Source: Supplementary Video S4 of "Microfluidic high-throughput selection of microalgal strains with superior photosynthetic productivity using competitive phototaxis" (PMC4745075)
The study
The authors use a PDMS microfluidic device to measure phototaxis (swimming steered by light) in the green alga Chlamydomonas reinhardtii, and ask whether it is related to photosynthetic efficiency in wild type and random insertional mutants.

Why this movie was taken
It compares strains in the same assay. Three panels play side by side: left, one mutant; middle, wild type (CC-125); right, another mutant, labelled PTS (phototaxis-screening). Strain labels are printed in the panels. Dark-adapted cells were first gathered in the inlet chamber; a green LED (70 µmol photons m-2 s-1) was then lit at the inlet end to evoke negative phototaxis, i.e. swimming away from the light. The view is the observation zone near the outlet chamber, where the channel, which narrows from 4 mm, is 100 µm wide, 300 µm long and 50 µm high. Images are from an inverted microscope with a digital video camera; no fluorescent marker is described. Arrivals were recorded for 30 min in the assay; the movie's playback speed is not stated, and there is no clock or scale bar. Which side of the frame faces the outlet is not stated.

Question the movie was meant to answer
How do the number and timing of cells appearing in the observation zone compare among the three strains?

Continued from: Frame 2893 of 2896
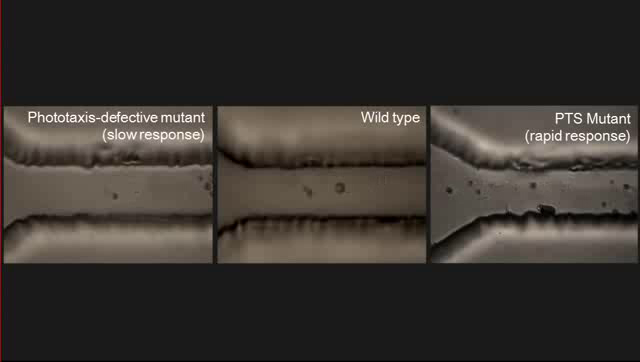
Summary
Each Chlamydomonas cell swims with two cilia and, from other work, steers by an eyespot that lets channelrhodopsins sense light from one side only; the resulting calcium signals adjust the two ciliary beats unequally (PMC8309459). Cells swimming away from green light should therefore pass through this neck. Most cells moved toward the flare, weaving at individual speeds. A few reversed while neighbours kept going, and PTS cells did not slow where the channel widens. Active swimming therefore dominates, although gentle flow was not excluded.

At frame 1, PTS already had about fifteen cells, wild type five or six, and the phototaxis-defective mutant none. PTS usually held 8–18 throughout, with a dip to about six or fewer near frame 2331. Wild type came in bursts of up to twelve or more (near 140 and 451), nearly vanished near 1241 and 1903, and mostly stayed at four or fewer after 2269. The defective mutant sent one cell from about frame 296, one that turned back near 1461–1481, one slow crosser (1706–1861) and one wanderer (1906–2370). Small cells followed from 2316, reaching about six at once near 2541, and the mutant was still arriving at the end.

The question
The movie answers this partly. The ranking by occupancy is clear: PTS highest, wild type intermediate, the defective mutant lowest, until late on, when the mutant often matches or exceeds wild type (2541, 2821, 2891). Occupancy overstates PTS's lead, because wild-type cells usually clear the neck faster (about 0.36 against 0.25 channel widths per five frames, if the panels share a time base). Occupancy times speed gives a rough estimate of similar throughput in the two strains over the first 480 frames and about twice as many PTS cells after that.

The order of timing is also visible: PTS and wild type are present from frame 1, whereas the mutant's steady arrivals begin only after about 2316. Whether PTS arrives before wild type is not shown, because both are present at the start and light-on is not marked. Starting densities are missing, and PTS's view includes more flare. Wild-type cells in the same paper's clocked movie swim at about 95 µm per second; if that holds here, this movie spans only about four minutes of the assay.

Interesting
First, the defective mutant's cells make slow and often unsteady progress. The late small cells cross at about half wild-type pace, and one large cell spent some 460 frames stalling and reversing in the neck. Both weak steering and slower net swimming may delay this strain. The pace difference is fairly secure, its cause a guess. Track whole paths from the inlet, with and without directional light, and measure speed and turning separately.

Second, wild-type supply comes in bursts and wanes while PTS supply continues. A limited pool of responders may run out, or cells may adapt: in other experiments phototactic sensitivity falls over tens of seconds of light, in step with chlorophyll fluorescence (PMC5471259). The waning is fairly secure, its cause a guess. Load equal, counted populations, image the inlet throughout, and manipulate redox state.

Third, single cells reverse. A large wild-type cell swam the whole neck upstream (about 2361–2460), and a PTS cell went about 1.4 channel widths upstream (906–956). I am confident of the movement, but not whether it is a change of phototactic sign or random reorientation. High-speed three-dimensional tracking with beads to report flow, plus light-direction switches, would distinguish these.

